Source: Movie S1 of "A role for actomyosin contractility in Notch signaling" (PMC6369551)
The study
The authors use live imaging and genetic changes to myosin II in the dorsal thorax (notum) of Drosophila pupae, together with cultured fly cells, to ask whether forces made by actin and myosin matter for Notch-Delta signalling. In the notum, this signalling sets which epithelial cells become sensory organ precursor (SOP) cells, the signal-sending cells that go on to form bristles.

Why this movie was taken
It is the control recording for basal protrusions, the thin actin-based extensions at the basal side of the cell. An SOP cell expresses UAS-GMCA under neur-GAL4. GMCA is the GFP-tagged actin-binding domain of Moesin and reports filamentous actin (shown in greyscale, brighter where there is more signal). Single panel; each frame is a confocal maximum projection over 2.1 µm. The printed clock runs from 0 to 1740 s over 349 frames, so about 5 s per frame. Scale bar 10 µm. Part of another labelled object lies at the right edge; the caption does not name it.

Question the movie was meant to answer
What are the shape and behaviour over time of the basal protrusions of a control SOP cell?

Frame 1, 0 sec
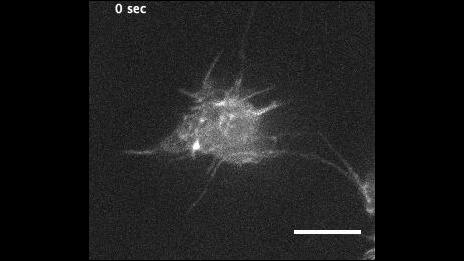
The sensory organ precursor (SOP) presents Delta to Notch on surrounding epithelial cells, pushing them away from the neural fate. Apical junctions reach only adjacent cells, so its basal protrusions are thought, from other work in the notum, to carry Delta signalling to cells further away and help space the bristles. Actin bundles stiffen and extend such protrusions, while myosin II can pull on the actin network. This control asks how they look and behave when myosin is unperturbed, before the study alters it. GMCA marks F-actin only in neur-expressing cells, so the dark surroundings are not empty: unlabelled neighbours should lie there.

At the start, the SOP already has an extended, many-armed basal surface. Tapered, filopodium-like protrusions radiate in several directions from a body roughly 15 µm wide, most reaching about 4–8 µm, with a fainter one extending further. Some are thicker and richer in F-actin at the base, suggesting bundles rooted in the cortex. Actin is also concentrated along parts of the cell edge and in one intense spot of unknown nature, perhaps a dense actin patch. Two long, thin processes span the gap to the other labelled object, possibly another SOP; a single frame cannot show which side made them, or whether any protrusion is growing or retracting.

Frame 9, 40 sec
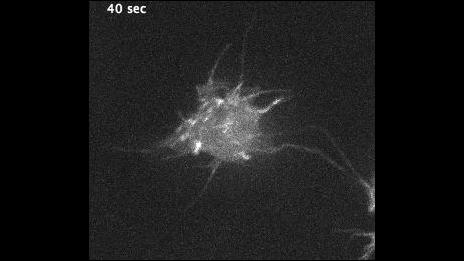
The SOP is remodelling its basal protrusions within tens of seconds, and each one behaves independently. The fine protrusion facing the other labelled object's side and the one opposite it reach about 2 µm further, roughly 3 µm/min, a rate compatible with actin assembly at filopodial tips. The opposite one also loses F-actin signal along its shaft, so its bundle may be thinning or tilting out of the 2.1 µm slice. Meanwhile a short protrusion shrinks back into the cell edge, and the thick, actin-rich one bends rather than disappearing, suggesting a bundle that flexes under load.

The cortex reorganises too: a compact F-actin focus appears along the lower edge by 15 s and persists, while the older intense spot stays put. Both long processes still span the gap, but the lower becomes more arched near the SOP, arguing against a taut link. A process from the other object appears within 5 s, probably too fast for growth and so likely entering the slice.

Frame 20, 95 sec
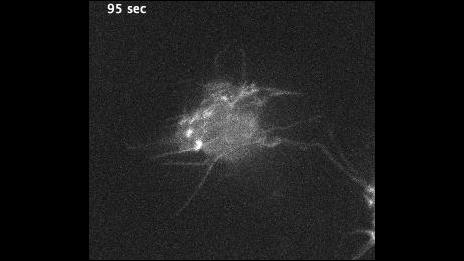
The SOP keeps a many-armed basal surface by turning protrusions over individually. The two fine ones opposite the long-lived lower protrusion shorten and lose F-actin signal gradually (one by roughly 4–5 µm), as does the long process facing away from the other object; actin disassembly or retraction could do this, though tilting out of the slice could contribute. Meanwhile the lower protrusion gains F-actin along its shaft and a thin one beside it becomes visible. The thick, actin-rich protrusion dims and converges with its neighbour, so bundles may be remodelling or crossing.

Cortical actin is equally uneven: the lower-edge focus is gone by about 70 s, so it was transient, while the intense spot endures and now sits at the root of a brightening protrusion, perhaps an anchorage site. A second focus forms near it.

Both links toward the other object develop sharp bends, and the upper becomes discontinuous near its bend. It may therefore be two processes meeting tip to tip, one from each cell.

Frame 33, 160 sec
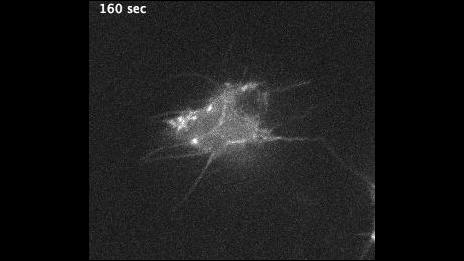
The SOP is now reorganising the F-actin in its basal body as well as in its protrusions. Between about 115 and 130 s a rounded, F-actin-poor area several µm across opens near the upper edge, framed by actin-rich strands. A thin part of the basal surface may have withdrawn or an unlabelled neighbour pushed in, though part of the surface leaving the slice could look similar. A curved strand also emerges across the body, perhaps a cortical bundle or a fold.

The older intense spot dims somewhat but stays at the root of its protrusion, while its neighbour gives way to a cluster of puncta at the tapering end away from the other object. Actin foci therefore differ: some turn over within a minute, whereas others last and could anchor a bundle.

Toward the other object, only one link is clear by 130 s. Its SOP half straightens and its bundle now runs into the body, consistent with tension or actin reinforcement at its root; its far half fades. Of the upper link, only the half attached to the SOP remains visible. The upper fine protrusions nearly vanish.

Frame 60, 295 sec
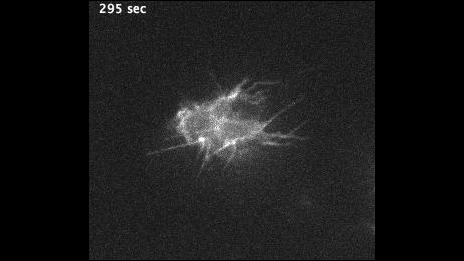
The SOP is withdrawing its longest reaches while sending out new protrusions, so the many-armed basal surface persists as its members are replaced. The SOP half of the former upper link retracts first, from about 7–8 µm at 135 s to an F-actin-rich stub by 215 s, so it was probably the SOP's own protrusion. The remaining link spans the gap until about 225 s, breaks near the other object by about 240 s, and its SOP part then shortens by about 6 µm up to 295 s, which suggests loss of contact followed by retraction. The other object fades too, so its side may simply be leaving the slice. The lower protrusion roughly halves, mostly after 250 s, as short new ones appear beside it. From about 250 s the stub regrows at several µm/min into a straight protrusion, probably by tip assembly.

Cortical F-actin builds on the upper edge by 250 s, then forked protrusions lengthen there. The tapering end rounds into an actin-rich arc, perhaps through cortical contraction. The F-actin-poor area loses part of its outer frame, as an indentation would, yet keeps a weak signal, as a thin part of the cell would. One lower focus persists at a protrusion's root, a possible anchor.

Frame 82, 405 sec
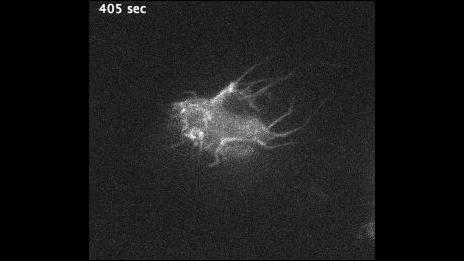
The SOP now keeps its longest basal protrusions on its upper edge and on the side facing the other object. The long process on the opposite side fades and shortens mostly by 350 s, while the upper array lengthens to about 8 µm or more. There, cortical F-actin tightens into a straight cable that ends at a protrusion's root, probably a reinforced base.

A bright focus flares mid-body at 315 s and has largely dispersed by 330 s. Such a brief burst resembles the actomyosin pulses of other epithelia, but myosin is not labelled here. The lower-edge focus instead gives way to a continuous curved strand by 385–405 s, suggesting bundling or a fold. A straight protrusion rooted there by 350 s later shortens and kinks. One facing the other object also kinks, so bundles buckle or meet obstacles.

The other object regains signal from about 330 s, yet no link reappears, favouring true loss of contact.

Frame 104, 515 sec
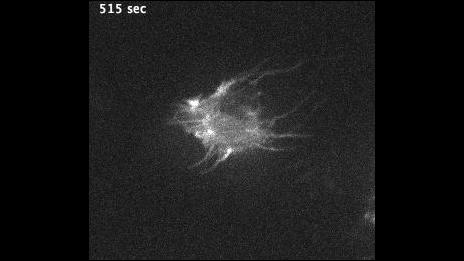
The SOP is shifting protrusion growth to its lower edge while keeping its reach toward the other object. The curved strand there weakens by 425 s and is gone by about 460 s, so it was a transient F-actin assembly. A focus that appears beyond it at 425 s brightens at the cell edge, and thin protrusions emerge around it from 460 s, forming a curved brush about 5 µm long by 515 s. Filaments freed from the strand may feed this growth, though new nucleation is equally possible.

Facing the other object, the uppermost kinked process straightens and then lengthens by about 480–490 s, so its bend was reversible, as expected of an elastic bundle relieved of load. The middle one instead changes arms: from about 435 s a second arm runs from its bend toward the other object, by 460 s the shaft continues into it, and the old arm is left as a detached segment. This could be branching, or two processes crossing.

The upper cable thickens, sprouts a short-lived spike at 480–505 s, and two long protrusions now converge on its end, perhaps by bundles zippering together. At the tapering end, the actin-rich arc breaks up as F-actin concentrates in one intense corner focus, possibly through local contraction.

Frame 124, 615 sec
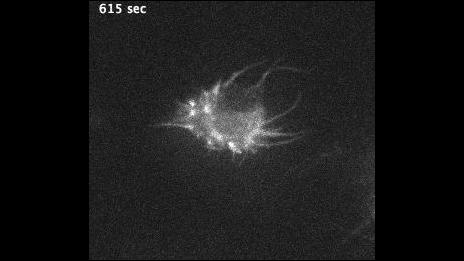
The SOP pulls back the brush on its lower edge while F-actin gathers in its basal cortex. The thin protrusions shorten to stubs by 550 s and are mostly gone by 565 s, leaving actin-rich foci at their roots. Over the same period, a band thickens across the body beside the tapering end. By 600 s it continues as an arc along the lower edge to the bases of the protrusions facing the other object. Recovered actin may feed it, or contraction may help haul the brush in; GMCA cannot separate these.

The upper cable breaks into foci and its two protrusions separate, so their convergence was not stable zippering. The second now joins a faint rim enclosing the F-actin-poor area, which stays brighter than the surroundings outside the rim, favouring a thin region within the cell outline.

At the tapering end, the corner focus splits and short spikes disappear, while one straight process lengthens by nearly 2 µm between 580 and 615 s, about 3 µm/min, a rate compatible with tip assembly, though sliding into the slice could add to it.

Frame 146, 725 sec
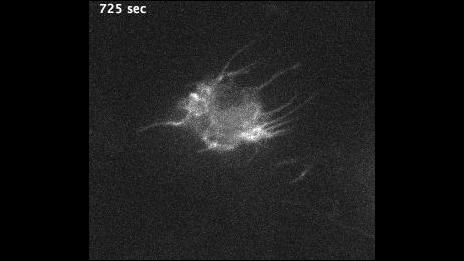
The SOP is concentrating its basal F-actin behind the protrusions that face the other object. Thin processes appear between the existing ones from about 635 s, making a near-parallel fan, and from 705 s an intense patch builds at their shared base. The fan precedes the patch, so the patch probably reinforces roots or collects recycled actin rather than starting the outgrowth; the lowest process shortens as it brightens.

The lower-edge focus disperses by 650 s, while a thin protrusion beside it lengthens, then fades after 670 s. On the upper edge a second process appears by 670 s, and the two share a stem by 725 s, by branching or bundling. The process at the rim of the F-actin-poor area straightens.

The tapering end rounds into an actin-rich lobe by 690 s, yet its process still gains about 2 µm, more slowly than before.

Isolated process segments appear in the gap from about 670 s, brightest at 725 s. Their owner is unclear, and no link is restored in this slice.

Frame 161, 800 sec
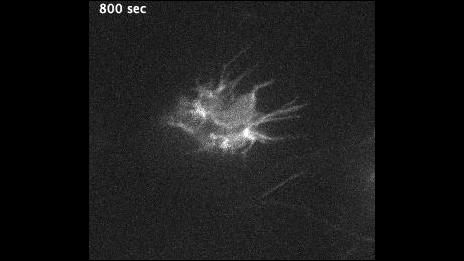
The SOP is focusing its basal F-actin into one compact hub. The patch behind the fan condenses by 750–760 s, and the once near-parallel protrusions now splay from it like spokes. A thin new one grows from it toward the lower side from 740 s, then bends and shortens by 800 s. Bundles may be drawn together at their roots by crosslinking or myosin pulling, but GMCA cannot show which.

At the tapering end, the long process is mostly lost by 760–775 s while a dim sheet of basal surface spreads outward around its root, so withdrawal and local spreading go together. The process at the upper corner more than halves, mainly after 775 s, and kinks where it meets a straight, actin-rich edge. The paired upper processes separate as short spikes appear beside them.

The isolated segment in the gap lengthens into a straight process that does not point at the SOP body, so it probably belongs to the other object.

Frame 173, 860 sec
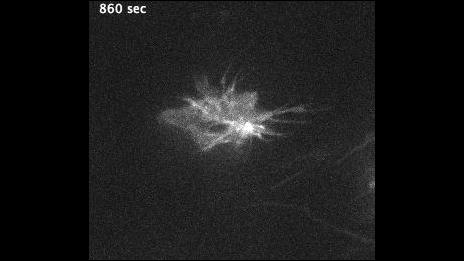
The SOP is reorganising its basal F-actin from scattered foci into an aster centred on the hub. The lower focus disperses by about 830 s and the one near the tapering end is drawn out into a straight strand running to the hub, while the hub itself stays put, widens and brightens. A second strand reaches the lower corner by 850 s, leaving an F-actin-poor oval between them. Crosslinking or myosin pulling could align filaments this way, and material from the lost foci may feed the hub, though local assembly is equally possible.

Protrusions still turn over around it. The thin, bent process on the hub's lower side straightens and re-extends at 810–825 s, then is lost by 830 s, so it lived about 90 s in all. The upper-corner process shrinks to a nub, and the long upper one gives way to short spikes. The tapering end keeps spreading as a smooth, dim sheet with few bundles.

Several processes now extend from the other object's side into the gap, strengthening the view that it too is protrusive.

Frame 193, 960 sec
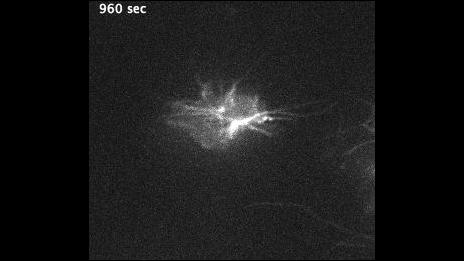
The SOP is condensing its aster into a thick actin bundle that runs straight into the protrusions facing the other object. The strands framing the F-actin-poor oval bow around it by 895 s. The oval then shrinks, closing by about 945 s as the hub brightens, elongates and shifts slightly toward the cell centre. Contraction of a surrounding actomyosin network could draw the strands together, but filaments assembling into the gap would look similar, and myosin is not labelled.

The fan reaches farther meanwhile: its longest process extends to about 12 µm by 905 s and curls upward at its tip. Around 935–940 s that tip appears to meet a faint process coming from the other object's side; by 950–955 s the two have parted. Such a brief meeting is what transient signalling contact between SOPs would look like, but signal this faint does not prove that membranes touched. A lower process of the fan straightens by 910–925 s, then shortens, and a bright bead on another shaft by 945 s may be locally concentrated or transported F-actin.

A second focus builds from about 895 s where the upper spikes root. At the tapering end the dim sheet draws back by 910 s, and bundled processes extend there by 960 s, so the cell switches between sheet-like and filopodial edges.

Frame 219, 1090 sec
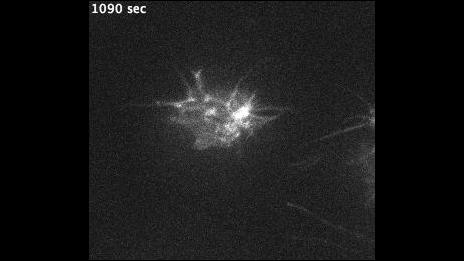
The SOP is breaking up its thick actin bundle and redistributing protrusive activity to other edges. From 980 s the bundle broadens into a slanting bar reaching the lower edge, then splits by 1025 s and becomes a kinked chain of foci by 1045 s. By 1090 s the lower foci have loosened into puncta, leaving a compact hub near the side facing the other object. The bundle was therefore a transient state; severing or lost crosslinking could break it, and myosin could pull its pieces apart.

The fan's longest process withdraws by several µm, mostly between 990 and 1025 s, and one of its lower processes curls into a loop around 1025 s. On the opposite side, a thin process is present by 970 s and lengthens by about 4–5 µm until about 1060 s, becoming the cell's longest reach. Upper spikes fork and extend, one curving far outward at 1070 s before fading. Foci appear by 1070 s mid-body and near several roots, suggesting renewed local assembly.

The other object extends straight processes toward the gap, while its long lower one loses its bent far end between 1070 and 1090 s, by retraction or leaving the slice.

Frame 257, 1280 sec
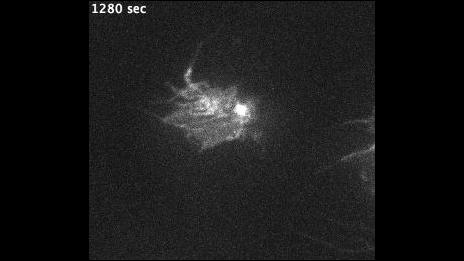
The SOP is pulling its protrusions back from the side facing the other object and sending its longest reach out of the upper edge instead. The fan is still extended at 1155 s, shrinks by 1185 s and is essentially gone by 1250 s, while the hub rounds into one compact focus by 1215 s. This hub outlasts the fan, so dense F-actin at the roots does not by itself maintain protrusions. Retracted actin may collect there, although some processes could have tilted out of the slice.

From about 1155 s, an upper spike extends into a curved process roughly 10 µm long by 1250 s. Its growth of several µm/min again fits tip assembly. By 1280 s its base is thicker and kinked and its outer part fainter, but it keeps nearly the same reach. Its neighbour collapses after 1215 s, as does most of the long process opposite the fan.

The mid-body focus disperses into puncta and strands running toward the tapering end, and the lower foci give way to a thin cortical rim, so F-actin is spreading except at the hub.

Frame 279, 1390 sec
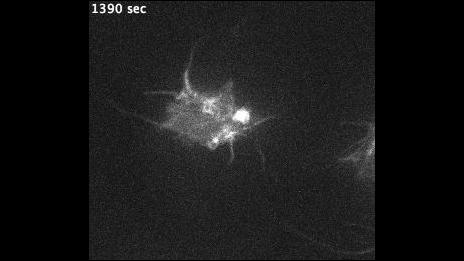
The SOP is rebuilding protrusions on its lower edge and toward the other object, but from new roots beside the hub rather than from the hub itself. Short spikes are present there by 1335 s, and a focus brightens among them by 1355 s. One process then reaches about 5 µm toward the other object's side as two thin ones extend from the lower side. Between 1370 and 1390 s the pointed lower corner rounds up and an actin-rich band forms along that edge, perhaps by cortical contraction or new assembly behind the spikes.

The kink in the upper process straightens and the process reaches about 12 µm by 1345–1365 s, then loses its outer third, ending near 8 µm by 1390 s. Beside it, a process thickens and lengthens until 1335 s, a focus flaring at its root on the way, then kinks and swings about its base, suggesting buckling or rearrangement of its anchorage. At the tapering end a thin process extends to about 8 µm by roughly 1310 s and stays out even as the body edge behind it loses its strands and pulls in by 1355 s, so body edge and protrusions again behave separately.

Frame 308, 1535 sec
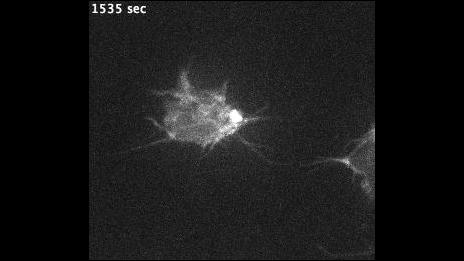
The SOP is again reaching toward the other object as both sides extend thin processes across the gap. A process below the hub persists but swings from pointing away along the lower side to point toward the neighbour by 1510 s, and lengthens. From the opposite side, a long process pushes several µm into the gap, and a bright focus marks its root by 1535 s. The two tips then lie only about 1–1.5 µm apart; that gap holds only traces of signal, so renewed contact is possible but unproven.

The SOP's F-actin moves too. The lower-edge band condenses into a bar at 1415 s, shrinks to a focus and disperses by 1460 s, while mid-body foci loosen. A new cortical band then forms along that edge by 1535 s, reaching the hub, which once more roots processes.

The upper process goes on shortening: by 1460 s only a thin, faint tip projects beyond its thickened base, and that too is nearly gone by 1535 s, perhaps as actin is drawn inward. At the tapering end, two processes splay in a V from one corner, suggesting a shared root.

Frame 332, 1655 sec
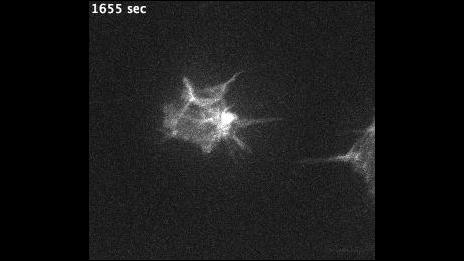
The SOP is pulling its basal F-actin into a network of strands while losing its reach toward the other object's process. The process below the hub comes within about 1 µm of the opposing tip at 1540–1570 s, is still long at 1575 s, then roughly halves by 1655 s as its base thickens, while the opposing process persists. Any contact was therefore brief or never made. A neighbouring process from the hub lengthens to about 9–10 µm by 1555–1585 s, its far end bent, then loses some 2–3 µm by 1655 s, so adjacent protrusions still behave independently.

The lower-edge band fades by 1595 s. A strand then links the upper process's root to the tapering end by 1635 s, and the hub becomes irregular, shifts inward and gains strands by 1655 s, resembling the earlier aster. Contractile alignment could do this, but so could new bundling. The upper process becomes a sharp bundle rooted at this junction, its neighbour lengthens, and an F-actin-poor strip opens between their bases.

At the tapering end, one arm of the V vanishes by 1555 s and the other withdraws after 1595 s.

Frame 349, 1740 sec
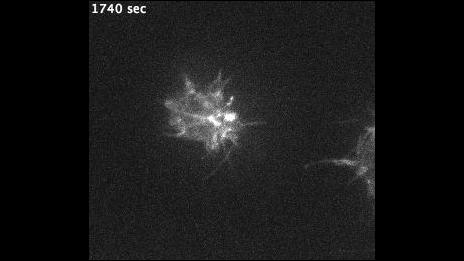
The SOP ends the recording still many-armed, with its F-actin shifting from the network of strands into a hub and a new neighbouring focus. The strand from the upper process's root to the tapering end fades by 1685 s, so it was transient. Another forms across mid-body from 1700 s, and a second intense focus lies on it beside the hub by 1740 s. Part of the hub may have been pulled off along this strand, or new actin may have assembled there.

The sharp upper process shortens and broadens at its base; its neighbour loses its outer length after 1685 s as a thin spike beside it persists. The process from the hub toward the other object's side shortens too. Below the hub, a root focus brightens at 1700 s and then breaks into puncta, while a fine process reaches away from the other object by 1740 s. The tapering end splits into short lobes.

The other object keeps its long process, now arched, as its body edge draws back, but no link is visible. Over 29 minutes, the control SOP stayed many-armed by continual replacement of its protrusions, while its visible basal outline shrank by roughly a third, through real compaction or a change in the depth sampled.

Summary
An SOP uses Delta to activate Notch in surrounding cells. Work elsewhere in the notum suggests that its actin-based basal protrusions carry this signal beyond adjacent cells (PMC4958321). Here GMCA showed the SOP's F-actin, but not Delta, Notch activity or myosin.

At 0 s, tapered protrusions radiated from a body about 15 µm wide, and two long processes spanned the gap to a labelled object, probably another SOP. The SOP half of one link withdrew to a stub by 215 s; the other link broke by about 240 s and retracted. A fan of protrusions facing that object grew from about 250 s, partly from that stub, and was renewed from 635 s. F-actin gathered into a hub at its base (705–800 s), then an aster (860 s) and a thick bundle (960 s), which broke up by 1045 s. The fan's longest process reached about 12 µm and seemed to meet a process from the other side at 935–940 s, but they parted by 955 s. The fan was gone by 1250 s although the hub remained. One upper process reached about 12 µm by 1345–1365 s, then shortened. Renewed reaching brought opposing tips within about 1 µm at 1540–1570 s without a visible link. At 1740 s the SOP was still many-armed, but its basal outline was about a third smaller and its protrusions shorter.

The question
The movie answers this partly: clearly for shape and dynamics in one control cell, not for typical values or function. The protrusions are thin, tapered and filopodium-like, often with F-actin-rich roots. Most are about 2–8 µm long, occasionally about 12 µm, and they are straight, kinked, forked or splayed in fans (0, 295, 800 and 1280 s). They extend and retract independently, often at several µm/min. One lasted about 90 s (740–825 s), whereas the upper process persisted, changing shape, from about 1155 s to the end; the mean filopodial lifetime reported in the notum is about 500 s (PMC3104346). The cell stays many-armed through turnover (compare 0 and 1740 s). The 2.1 µm slice can make tilting look like retraction, and this movie holds no myosin-altered cell for comparison.

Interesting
1. The F-actin hub first appeared behind an existing fan (705–800 s) and outlasted it (1250–1280 s). It may collect or recycle actin rather than start protrusions. I am confident of the sequence but not of the cause. Imaging GMCA with tagged myosin II, photobleaching the hub, and acutely inhibiting Rho kinase or Arp2/3 could separate contraction from local assembly.

2. Long processes linked the two labelled objects until about 225 s, tips from both sides seemed to meet at 935–940 s, and they came within about 1 µm at 1540–1570 s. Protrusions of neighbouring SOPs are reported to interact physically (PMC8933001), so the pair might signal intermittently. I am fairly confident of the early link, less so of the brief meeting, and not of true membrane contact. Differently coloured membranes in the two SOPs, deeper stacks, and Delta and Notch reporters would test this.

3. Some protrusions kinked and then straightened without collapsing at once (uppermost of the fan, 405–480 s; upper process, 1280–1345 s). They may be elastic bundles buckling against neighbours or matrix. I am fairly sure of the bending, unsure of the load. Labelling neighbours and matrix, laser-cutting shafts, or reducing a bundler such as fascin could test it.

